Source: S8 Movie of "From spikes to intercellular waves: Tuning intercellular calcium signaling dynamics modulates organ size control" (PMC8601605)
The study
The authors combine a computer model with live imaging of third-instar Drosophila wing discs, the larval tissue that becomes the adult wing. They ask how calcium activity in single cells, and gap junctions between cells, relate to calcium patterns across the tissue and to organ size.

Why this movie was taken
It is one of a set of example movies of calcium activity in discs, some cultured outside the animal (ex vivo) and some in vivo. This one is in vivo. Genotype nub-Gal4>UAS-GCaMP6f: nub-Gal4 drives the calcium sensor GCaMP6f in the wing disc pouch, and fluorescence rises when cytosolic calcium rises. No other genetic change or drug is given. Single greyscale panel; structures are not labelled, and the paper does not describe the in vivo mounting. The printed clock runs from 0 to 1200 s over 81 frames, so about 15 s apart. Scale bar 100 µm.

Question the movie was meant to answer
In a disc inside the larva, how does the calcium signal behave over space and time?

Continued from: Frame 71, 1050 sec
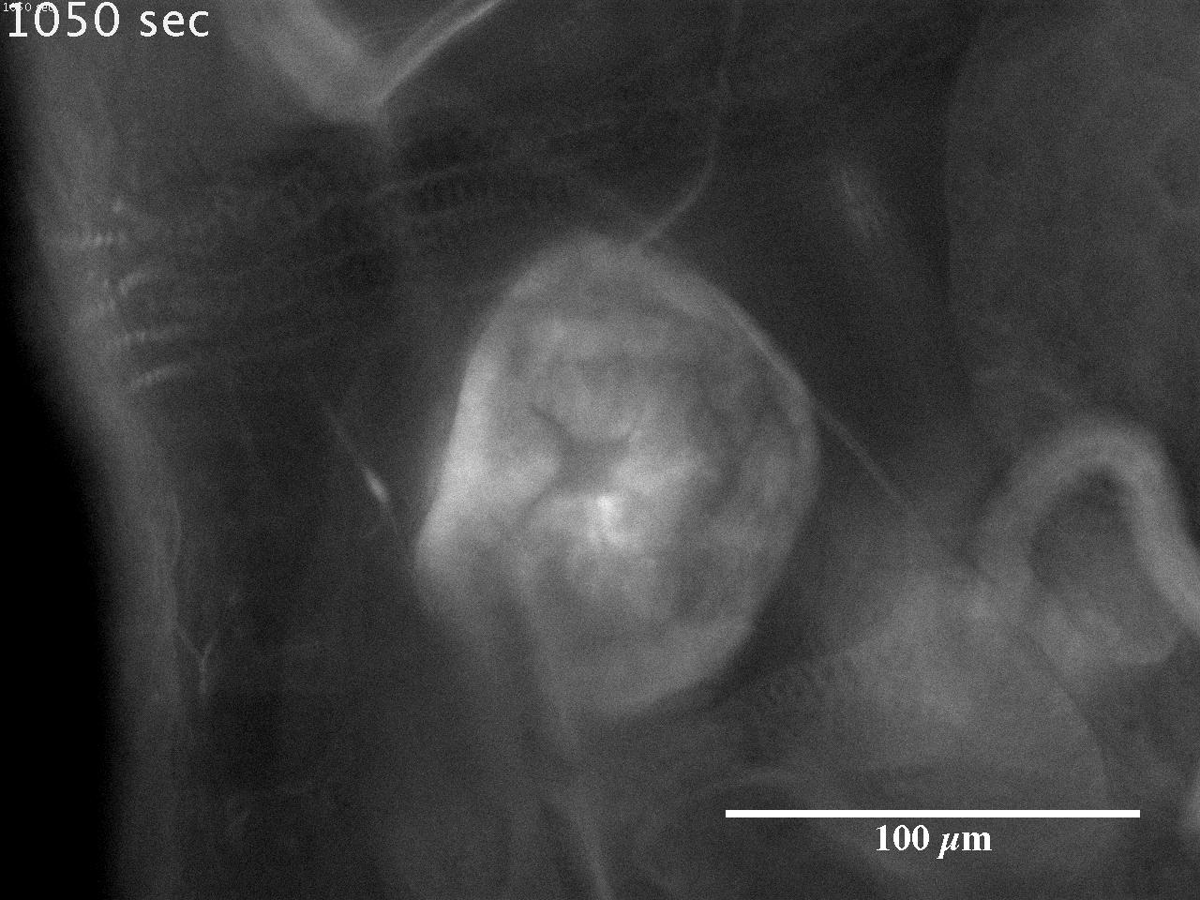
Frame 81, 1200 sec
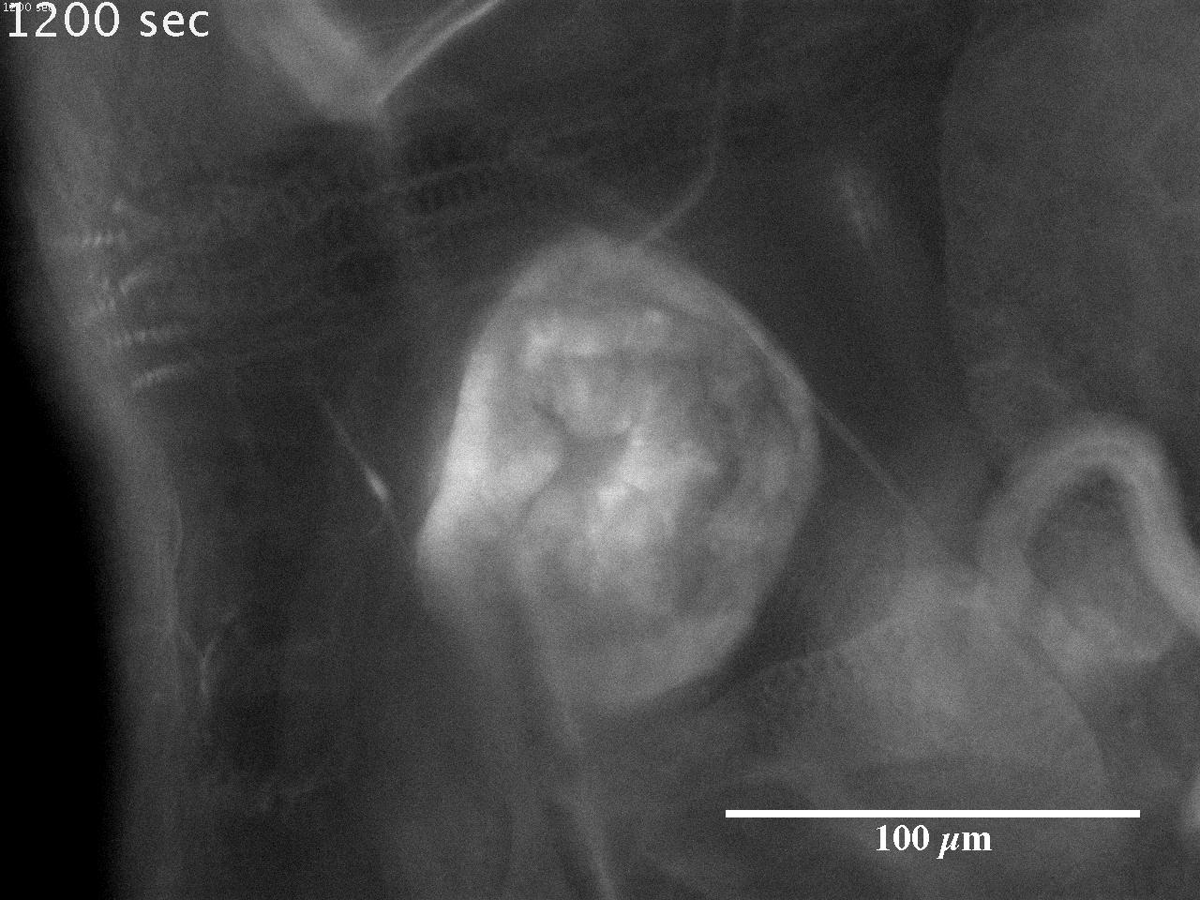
The tube-end pouch cells now give the clearest directional spread so far: calcium activity starts next to the bright flank and recruits cells sideways along the rim. A focus about 3 µm wide at 1065 s grows to about 7 µm at 1080 s, 16 µm at 1095 s and 26 µm at 1110 s. Its leading edge advances roughly 0.6 µm/s, similar to the 0.51 µm/s of local calcium bursts in IP3-receptor knockdown discs (PMC4980486), and fits IP3 or calcium passing through gap junctions. It then shrinks. A separate spot appears farther along the rim at 1140 s, by 1155 s two patches together span nearly 40 µm, and by 1185 s all have cleared. The first cells stay bright until 1155 s, so they either sustain release or refire, unlike most sites, which clear within one sample.

Cells above the gap brighten at 1065, 1095 and 1155 s, with a dark strip separating them from the rim activity. Below the gap, the group flares at 1065-1095 and 1140-1155 s, and its recurrent focus dims at 1125 and 1185 s. At 1185 s almost the whole pouch is quiet; by 1200 s the gap's edge and tube-end cells fire again.

Over 20 min, this disc in vivo shows long single-cell-sized rises and brief, recurring multicellular transients, but no pouch-wide wave.

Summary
Wing pouch cells inside the larva fire brief, recurring calcium rises that stay in single cells or small groups. From other work, IP3 receptors, SERCA and the gap-junction protein Inx2 are needed for long-range waves in this tissue (PMC4980486); this movie shows only the calcium. Most rises last one 15 s sample, and sites refire after about 30-45 s: cells above the central gap are bright at 165, 195, 225, 255 and 285 s and dim between. Below the gap, neighbouring groups take turns (465-510 s), later around a recurrent focus (915-1170 s). Activity along the tube end and crease-side rim is strong at first, then almost stops by about 650 s, leaving the centre active. From 1065 to 1110 s activity spreads along the tube-end rim at roughly 0.6 µm/s. One cell or tight group beside the crease is bright from about 315 to 435 s without visible recruitment. The flank remains bright, probably from thickness or sensor level. Overall dimming affects surrounding tissue at least as much, so it is not a calcium response.

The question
In this disc, calcium activity is asynchronous, recurrent and local: a rapid flicker of groups up to about 43 µm across (180 s), with a few long single-cell-sized rises. No wave crosses the pouch in 20 min, in line with in vivo discs elsewhere that showed confined spikes travelling a short distance (PMC5317010). The movie answers the question partly. It shows where and when activity occurs, but 15 s sampling is so close to the firing interval that true durations and cycle lengths could be shorter, and spread is hard to separate from neighbours taking turns. One disc cannot show what is typical, nor can it test gap junctions or exclude rarer waves.

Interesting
1. Several sites alternate between bright and dim on successive samples, out of step with each other. The alternation is fairly certain; whether the true cycle is 30 s or faster, and whether ER refilling sets it, is not. Image at 1-2 s with a membrane marker, then lower SERCA or IP3 receptor in clones.

2. The cell or tight group beside the crease held calcium high with no visible response nearby, and a spot at the same place lit up briefly at 960 s. It may be weakly coupled, dividing or stressed; dying is less likely if it is the same cell. Combine a red calcium sensor with innexin, mitosis or caspase reporters.

3. Activity withdraws from the rim as the pouch shortens along its long axis, from about 128 to 116 µm, and the body wall shifts by about 5 µm. Elsewhere, squeezing or stroking the larva triggers long-range waves (PMC4980486), yet none appears here. Rim cells may have become less excitable, or the rim may have tilted out of focus. My confidence in a link is low. Take z-stacks with a calcium-insensitive marker and apply controlled compression.

